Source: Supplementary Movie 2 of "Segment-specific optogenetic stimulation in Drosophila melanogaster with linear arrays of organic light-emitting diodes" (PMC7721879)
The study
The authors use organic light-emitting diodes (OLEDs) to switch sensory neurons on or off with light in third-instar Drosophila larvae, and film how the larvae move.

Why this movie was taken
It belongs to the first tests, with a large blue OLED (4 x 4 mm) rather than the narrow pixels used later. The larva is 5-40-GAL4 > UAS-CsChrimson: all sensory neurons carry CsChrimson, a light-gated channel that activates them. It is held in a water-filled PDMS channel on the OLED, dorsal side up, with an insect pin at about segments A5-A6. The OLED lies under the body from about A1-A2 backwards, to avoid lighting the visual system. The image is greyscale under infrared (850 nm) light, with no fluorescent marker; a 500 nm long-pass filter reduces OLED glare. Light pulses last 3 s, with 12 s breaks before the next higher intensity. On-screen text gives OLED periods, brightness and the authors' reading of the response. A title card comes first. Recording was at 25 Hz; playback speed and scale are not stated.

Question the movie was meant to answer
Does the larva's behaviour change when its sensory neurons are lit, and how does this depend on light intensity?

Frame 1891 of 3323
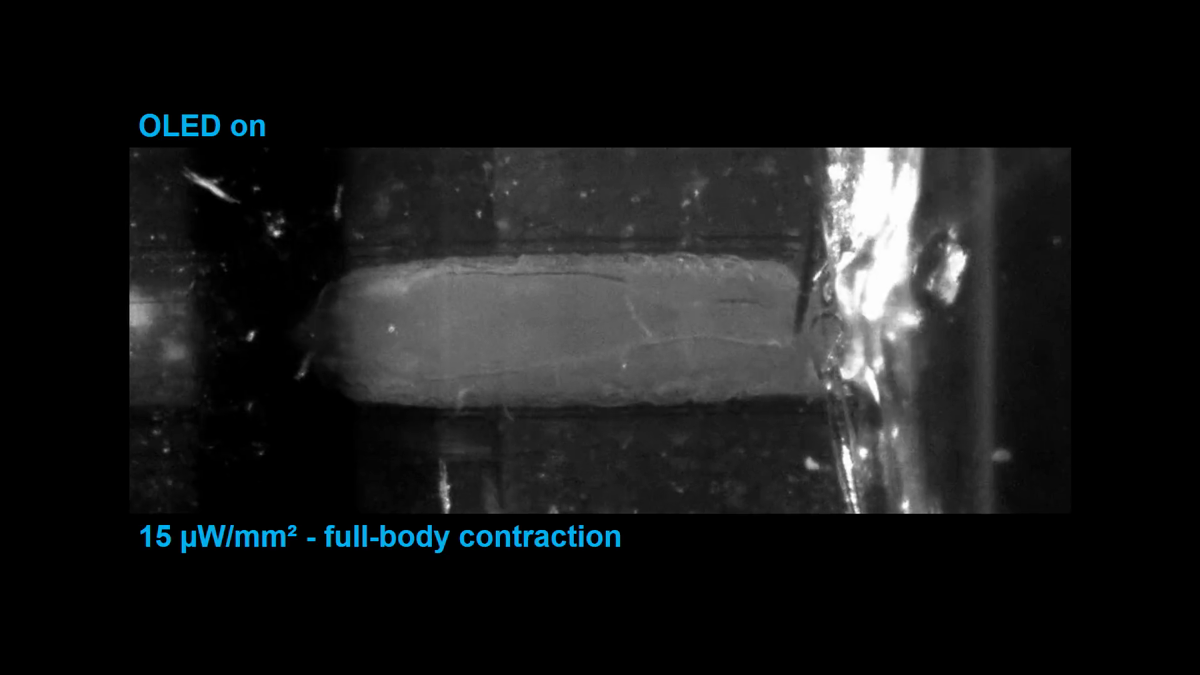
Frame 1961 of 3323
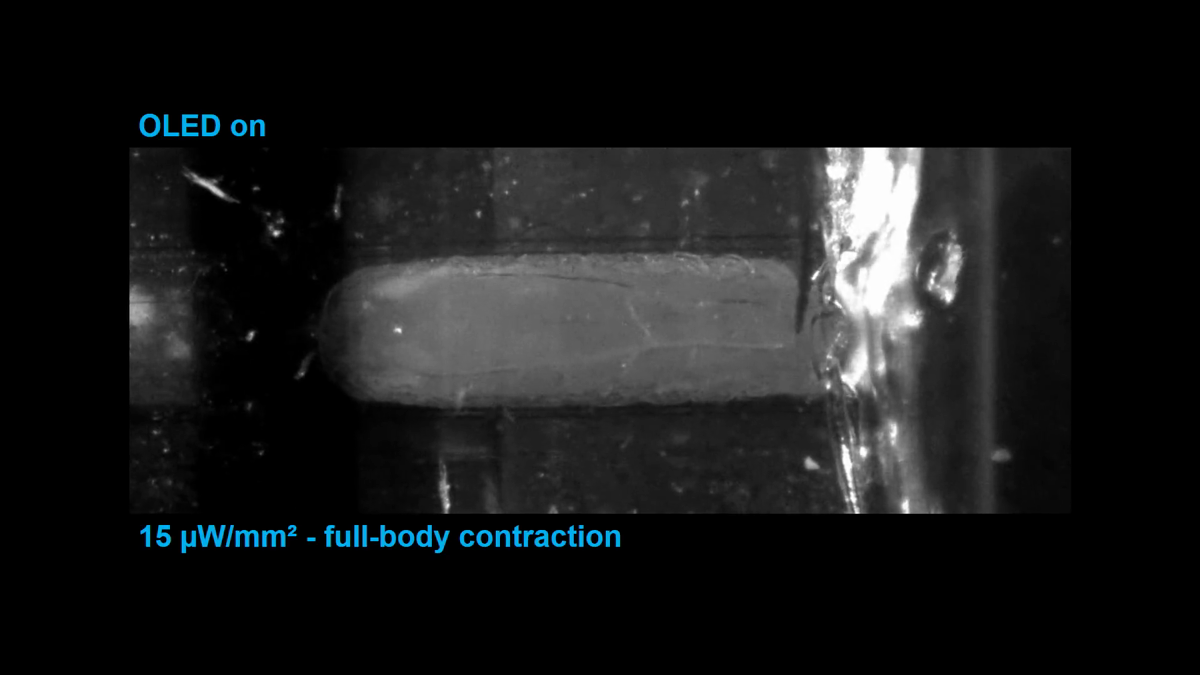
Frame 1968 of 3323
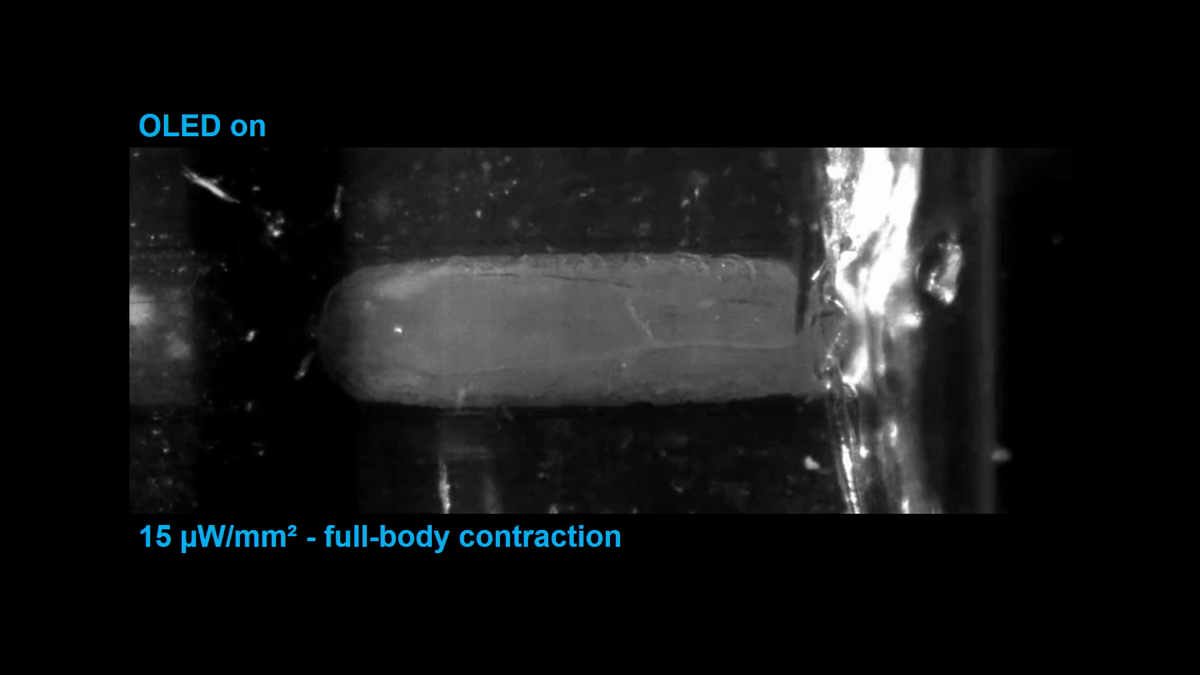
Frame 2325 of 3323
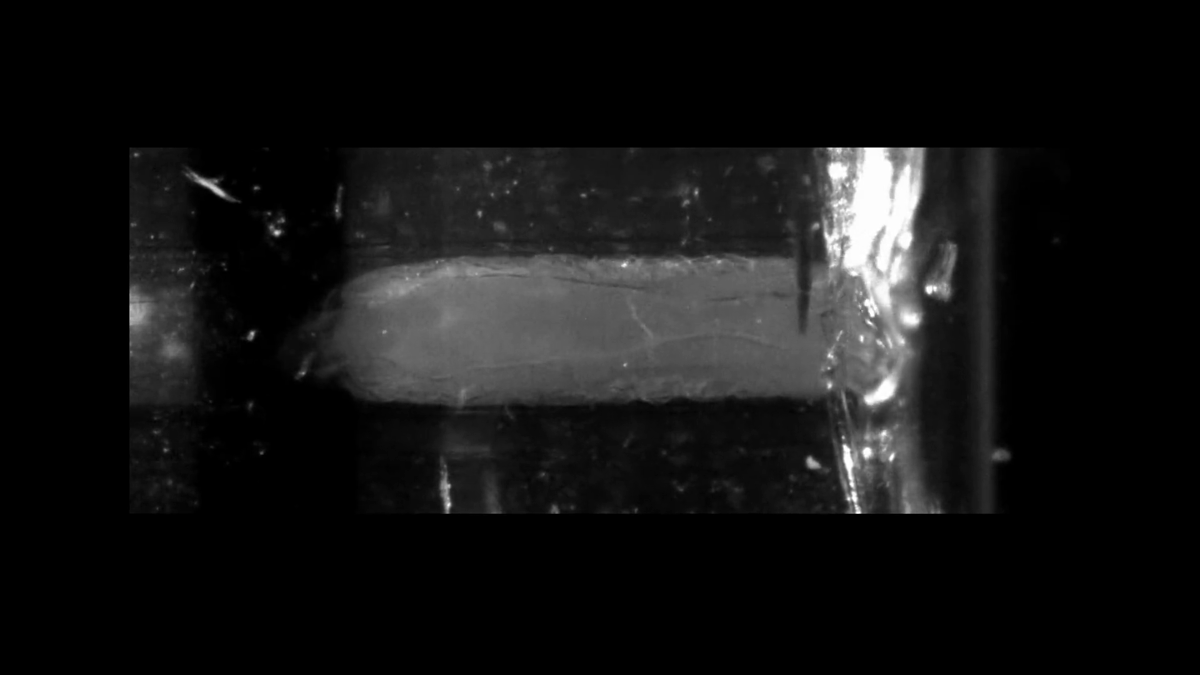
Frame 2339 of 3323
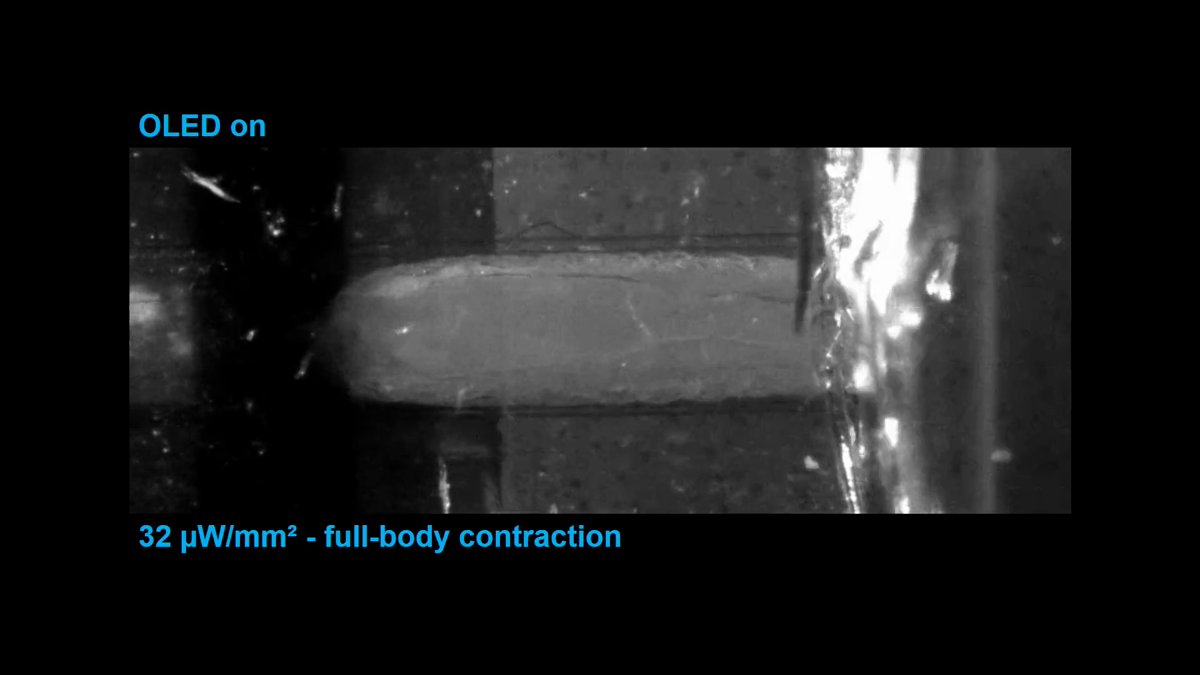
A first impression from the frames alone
Release after light has two parts: the directly lit tail partly lets go soon, while the unlit head holds for many seconds. After light-off the tail partly refills within about 2 s and then plateaus, while the head stays tucked for several seconds more. The front lies ahead of the glare edge, so the region without direct light is the slowest to release. CsChrimson should close far faster than this. Inference: the early step is loss of light-locked drive, and the late step is persistent cord output to anterior segments or suppression of head extension. Passive mechanics could contribute, because an infolded head may need active trunk squeezing to pop out.

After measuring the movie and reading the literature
Larva stays tucked long after sensory light ends
In one pinned fly larva, after each of five 3-second flashes that activate its body-wall sensory neurons, the head took about 8 to 11 seconds to stretch fully out again and the body moved little, whereas the tail began to refill first after only three of the five.

The decisive tests cannot be run here: no motor activity is imaged, no unconfined or relaxed larva is shown, and no second CsChrimson larva on the large OLED is available. The cause is therefore untested, and everything below concerns one pinned larva.

What is seen: after 5 of 6 pulses (2-61 µW/mm²) the head takes 9.7, 7.7, 9.3, 8.1 and 10.7 s to stretch back out. It is visible in raw frames and is not a splice or glare effect. The sixth pulse, 0.6 µW, gave only about 3 s, so duration is not wholly independent of light level.

The claimed order, tail early and head late, holds after 3 of 5 pulses. After 15 and 32 µW the tail refills partly in 2-3 s and then plateaus; after 2 µW it does so more weakly. After 9 µW the tail only creeps. At 61 µW the tail swells while the light is still on and the front is retracting, which speaks against light-locked drive holding the tail. The head is flatly held after only 2 of 5 pulses (9 and 32 µW); it creeps out after 2 and 61 µW and sinks further after 15 µW.

Motion of head, trunk and tail falls after 5 of 5 pulses, but only slightly below a baseline already low after 9 and 32 µW, and the larva is not still after 61 µW. One tail measure failed to show the 15 µW refill and was set aside because raw frames do.

I favour, at about 0.5, a pause of the crawling rhythm that outlasts the light, with fluid moving passively between the ends. Persistent drive to anterior muscles (0.2) and a mechanical or hydraulic hold (0.25) are not excluded. What looks like an air-water meniscus ahead of the larva is drawn in and creeps back after the two strongest pulses, so the larva acts partly as a piston.

The hold is absent from the control on the same OLED and from the local-pulse movies, which do not repeat the stimulus.

The source paper says the contraction is typically held while the light is on, and its Fig. 3 measures length only around light-on. It reports 0.85 s to resume crawling after local light. An earlier OLED study found relaxation at switch-off with motor-neuron drive. What is left as new is a slow head return after whole-abdomen sensory light in one animal, not found in print in a limited search.

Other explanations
(1) Persistent cord drive specifically to anterior muscles (first reader's main inference). For: the head is slowest, lies ahead of the lit edge, and withdraws further after light-off at 15 µW. Against: trunk motion also falls, the tail does not fully recover, and the tail releases inside the light at 61 µW. Untested: needs motor-neuron imaging. About 0.2.
(2) Mechanical or hydraulic hold: infolded head, larva as a piston in a water-filled channel. For: a curved bright ring, read as an air-water meniscus, is drawn in ahead of the head at 32 and 61 µW and creeps back over about 6 s; gradual head creep after 2 and 61 µW fits passive recoil; pin and fluid edge at the tail. Against: pop-outs after 9 and 32 µW look active; before stimulation the head cycles in and out every 2-3 s in the same channel, though less deeply infolded. Untested: needs an unconfined or relaxed larva. About 0.25.
(3) Slow closing of CsChrimson or lingering sensory firing. Against: no trend from 2 to 61 µW; local pulses in the same genotype end in 0.85 s on average. The shorter 0.6 µW pause is mildly for it. About 0.05.
(4) Artefact. Glare steps are large, but head and tail changes are visible in raw frames in the dark; no freeze or splice apart from the title card. Excluded for the slow head return; possible for tail steps of a few pixels (2 and 9 µW).

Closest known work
Nearest opened: PMC7721879 (source), same genotype, 0.85 s recovery after local stimulation and persistent crawling modes; left as new is only the roughly ten-fold longer head return after whole-abdomen light, in one larva. PMC4971487 (opened): OLED-driven ChR2 in motor neurons, whole-body contraction with relaxation after switch-off, locked to a 5 s on/5 s off cycle; motor rather than sensory drive, unpinned. PMC3748116 (opened by keyword): hunching and off-reactions after vibration and air current; no head-tucked pause after optogenetic sensory drive in the passages shown. PMC12165694 (opened by keyword): class III md activation and cold-evoked contraction; its optogenetic behaviour assay is 5 s off/5 s on, so release is not evident. Abstract only: PMC8134441, Canon neurons and muscle relaxation; PMC6736843, C. elegans RIS, persistent locomotion stop.

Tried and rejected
Automatic reading of the OLED text by colour or brightness failed, so glare steps were used. Patch tracking of trunk landmarks gave jumps and low correlations at several patches, so trunk strain is not claimed. The absolute-threshold tail edge did NOT show the refill after 15 µW (842 px at 0.2 s, 846 at 1.5 s, back to 842-844) and its outer edge stayed at about 920; I judged it locked to another bright edge, since raw frames and the kymograph show refilling, and used the relative edge. The relative edge jumps after 61 µW (885 to 846 and back) are threshold switches. Not run: passive or unconfined larva, muscle or neural imaging, a second CsChrimson larva on the large OLED (no such movie); statistics beyond one animal.

